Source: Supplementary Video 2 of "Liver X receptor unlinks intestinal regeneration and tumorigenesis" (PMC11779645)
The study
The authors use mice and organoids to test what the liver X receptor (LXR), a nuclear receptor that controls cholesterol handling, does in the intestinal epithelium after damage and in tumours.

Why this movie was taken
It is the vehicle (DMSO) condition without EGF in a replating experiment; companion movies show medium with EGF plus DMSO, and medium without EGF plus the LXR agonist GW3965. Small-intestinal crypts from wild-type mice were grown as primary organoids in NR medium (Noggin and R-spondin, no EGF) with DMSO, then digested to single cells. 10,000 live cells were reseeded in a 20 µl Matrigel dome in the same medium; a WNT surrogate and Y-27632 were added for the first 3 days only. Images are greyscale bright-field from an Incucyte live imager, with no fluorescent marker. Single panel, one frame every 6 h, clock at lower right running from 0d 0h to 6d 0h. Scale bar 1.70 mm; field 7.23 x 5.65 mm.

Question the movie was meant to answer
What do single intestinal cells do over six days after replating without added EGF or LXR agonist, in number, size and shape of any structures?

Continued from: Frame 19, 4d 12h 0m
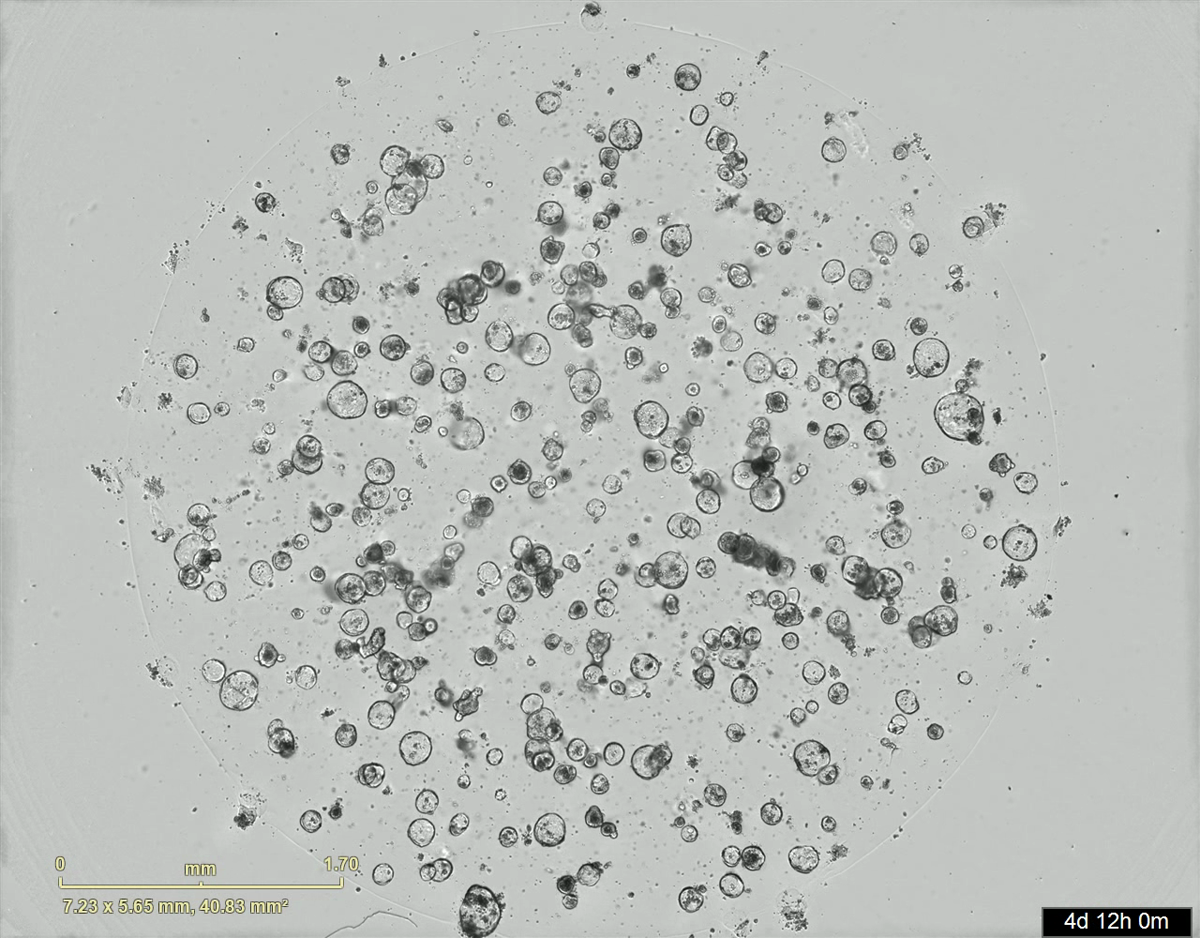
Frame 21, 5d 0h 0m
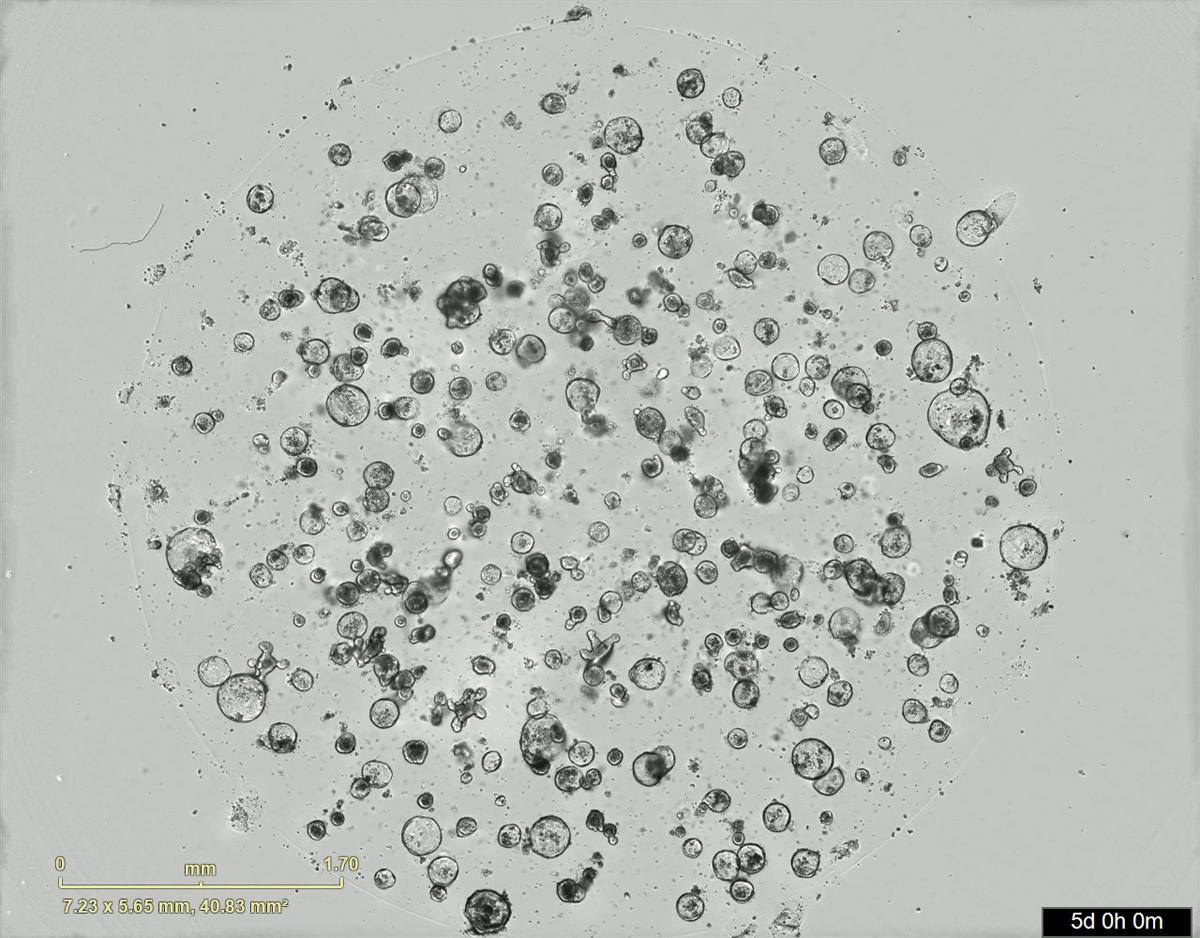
Crypt-like budding advances in a minority of epithelia. The lobed structures lengthen stepwise at 4d 18h and 5d 0h into several blunt, finger-like projections, some about 70-100 µm long, around a small, thick-looking body. In other intestinal organoids, Paneth cells at the tips maintain WNT-high stem zones, while apical constriction and loss of lumen fluid help shape the buds; neither cell identities nor forces are visible here. Budding is not confined to small bodies: one cyst still inflated at 5d 0h carries a single small bright knob on its wall.

Most structures remain cystic, and the largest widens from nearly 300 to about 370 µm, so NR medium still supports growth without added EGF.

Other cysts deflate. One clear sphere of about 180 µm becomes a smaller, dark, knobby body by 4d 18h, and the sphere that had begun to narrow is a dark body by 5d 0h. The first still has a defined outline 6 h later, so emptying is not the same as disintegrating. Rupture, leakage or fluid absorption could each empty a lumen. More interiors darken, consistent with shed cells accumulating, and one touching cluster compacts into a single lobed mass, through fusion or collapse.

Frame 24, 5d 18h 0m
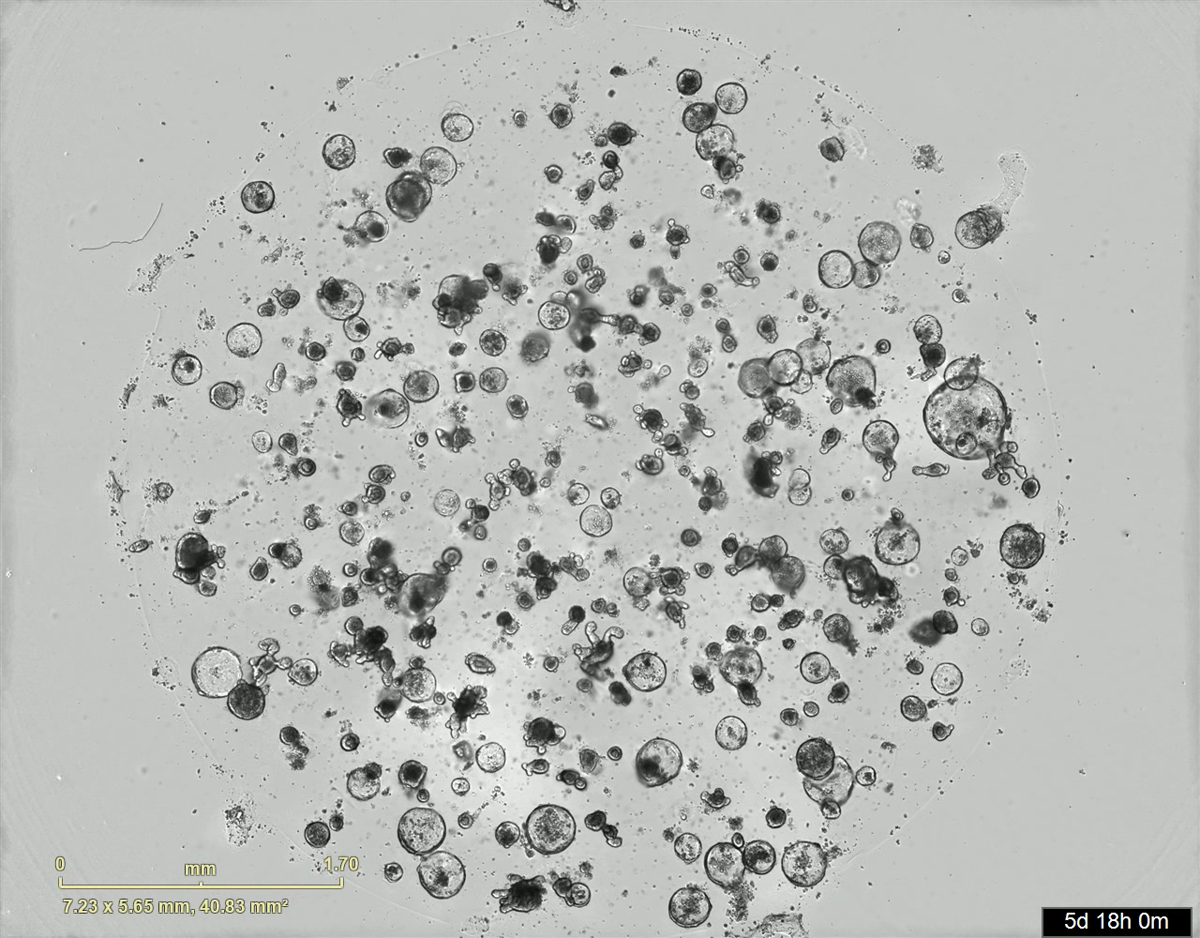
Two programmes now run side by side: some epithelia keep inflating while others deflate and bud. The largest cyst widens from about 370 to 490 µm, adding roughly 75% to its wall area, so stretch as well as division probably contributes. Elsewhere, several large cysts darken and then shrink. Two of about 250 µm become granular inside by 5d 6h while losing less than a tenth to an eighth of their width, then narrow to about 170 µm by 5d 12h, losing roughly two thirds of their enclosed volume since 5d 0h. Shed cells probably accumulate before the lumen empties, and emptying over hours fits leakage or absorption at least as well as a sudden burst.

Both persist as compact, dark bodies. One shows small knobs at 5d 12h that lengthen into bulb-tipped buds by 5d 18h; folds of a collapsed wall would not readily grow in this way. The cyst that carried one knob at 5d 0h is small, dark and many-budded by 5d 6h. In other intestinal organoids, enterocyte-driven loss of lumen volume, by 20-80%, accompanies crypt budding and helps drive it (PMC11999871); the timing here fits that.

More small structures become lobed, and established buds lengthen, some curving. Self-organised crypt budding is thus spreading without added EGF, probably sustained by local WNT and EGF-family ligands.

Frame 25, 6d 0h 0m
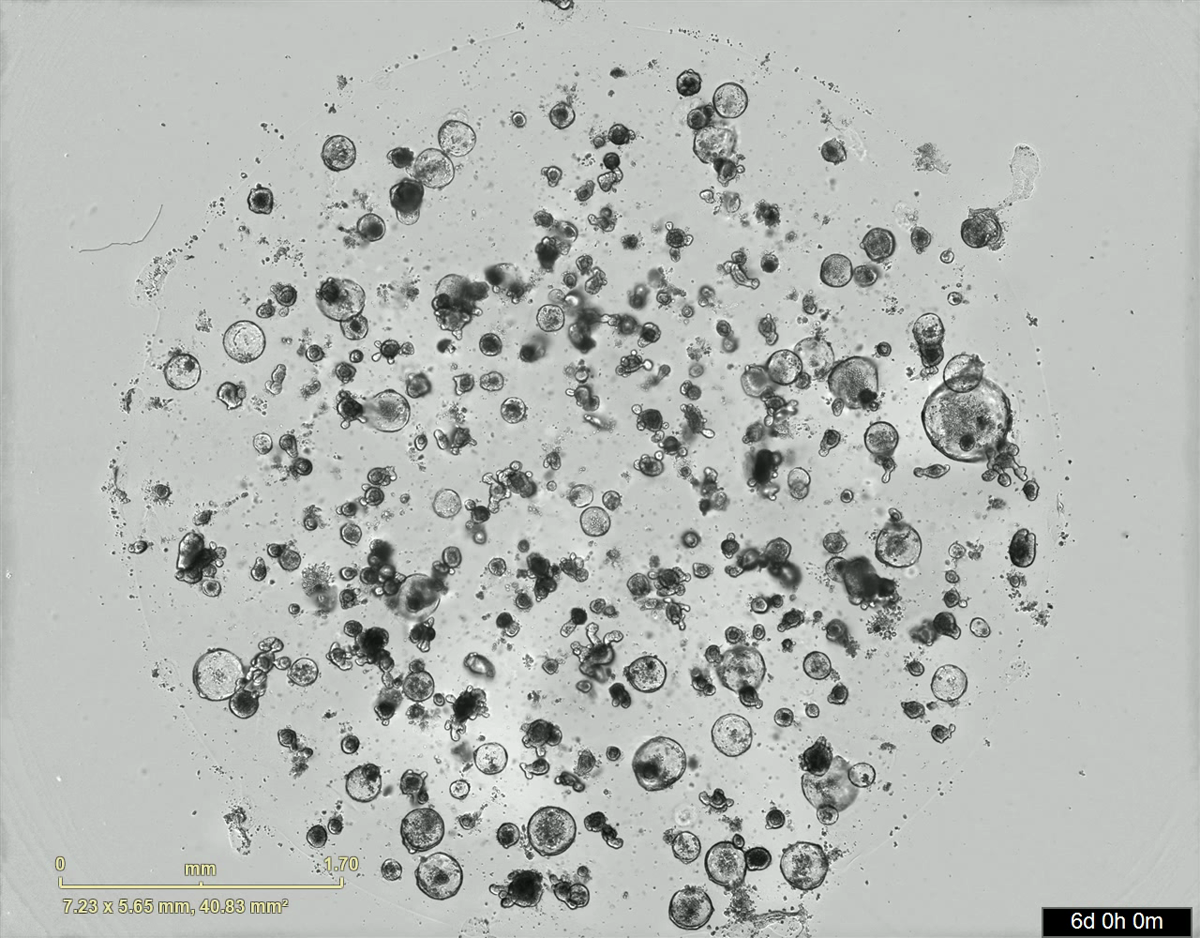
By day six, survivors have rebuilt a mixed population of cysts and budded, crypt-like organoids without added EGF, and the split between inflation and deflation is still widening. Some cysts still swell: the largest goes from about 490 to 520 µm, and two clear spheres widen from roughly 200 to 250 µm. Over the same 6 h, several others shrink from about 215-270 to 160-200 µm and darken further. Lumen fluid loss, with the wall contracting around retained shed cells, fits best.

One of these, already granular inside at 5d 18h, becomes a compact, knobby body within this single interval. Small buds could be exposed as the lumen empties, or its wall may simply have folded. Buds on cysts that emptied earlier persist or lengthen slightly, which favours true budding and self-sustaining crypt zones, probably fed by epithelial WNT and EGF-family ligands. Elsewhere, mouse organoids in NR medium also keep proliferative crypts, and Paneth cells secrete EGF (PMC13524303).

A few hundred structures from 10,000 cells suggests only a few percent succeeded, though clumps and fusion blur clonality. Whether EGF or LXR activation improves this needs the companion movies.

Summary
Intestinal epithelium rebuilds itself when stem-like cells divide, seal a polarised sheet around a lumen and then set up local WNT-high crypt zones. At 0d, dissociated cells had no such organisation. By 18 h a minority had enlarged, and by 1d 12h many formed multicellular-sized spheres of about 30-50 µm. Under WNT surrogate and Y-27632, hundreds became thin-walled cysts, typically 70-100 µm wide at 3d 0h, probably through division, cell flattening and fluid pumping. Growth continued after the scheduled withdrawal, but epithelia near the dome margin began to shrink at 3d 0h and disintegrated from 3d 6h; at least one ruptured cyst probably resealed and regrew. Fates then diverged. A first projection appeared at 3d 18h, clear knobs at 4d 6h lengthened into finger-like buds by 5d 0h, and budding had spread by 6d 0h. The largest cyst swelled from about 200 µm at 3d 18h to 520 µm at 6d 0h. From 4d 12h other large cysts emptied, and several became compact, budded bodies. Local WNT and EGF-family ligands probably sustained the survivors, but neither was visible.

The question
Without added EGF or LXR agonist, most reseeded cells build nothing, while a few hundred structures emerge from 10,000 cells, roughly a few percent (about 440 wider than 60 µm at 3d 0h). They grow almost entirely as round cysts until about day 4 (1d 12h to 4d 0h), then become a mixture of cysts, budded organoids and compact dark bodies (5d 0h, 6d 0h). By 6d 0h clear cysts are commonly 150-270 µm, with one near 520 µm, and many smaller structures are lobed. The movie answers the descriptive question clearly for size and shape, but only partly for number, because starting clumps, fusion, overlap and loss blur clonality. The single companion domes suggest differences: with EGF a similar number of cysts was larger at 3d 0h (typically about 115 against 92 µm, among those over 60 µm) and most were compact and budded by 6d 0h; with GW3965 there were more structures (about 570) of similar size. One dome per condition cannot establish these effects, which need replicates.

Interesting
First, several large cysts filled with granular material, then emptied over 6-12 h, and buds on some lengthened afterwards. Lumen emptying may release crypt budding, as reported in other organoids (PMC11999871), or both may follow from differentiation. I am confident of the order, but not of the cause of emptying. Minute-scale imaging with a lumen dye, plus blocking fluid absorption or puncturing cysts, would separate absorption, leakage and rupture.

Second, the earliest buds formed mainly on thick-looking cysts about 100-130 µm wide, while many larger cysts stayed round, so size alone does not appear to trigger budding. Founders may differ in Paneth-cell formation or in leaving a regenerative state. My confidence is moderate. Tracking single founders with Lgr5 and regenerative-state reporters, then staining for lysozyme, would test this.

Third, early loss clustered at the dome margin, starting in the 6 h when new debris around the dome points to a medium change. The domes with EGF and with GW3965 show the same debris and margin loss, so lack of EGF is not required. Handling damage or regained actomyosin tension could rupture cysts there. The spatial pattern is fairly clear, its cause uncertain. Mock changes and continued Y-27632, with a death dye, would distinguish them.

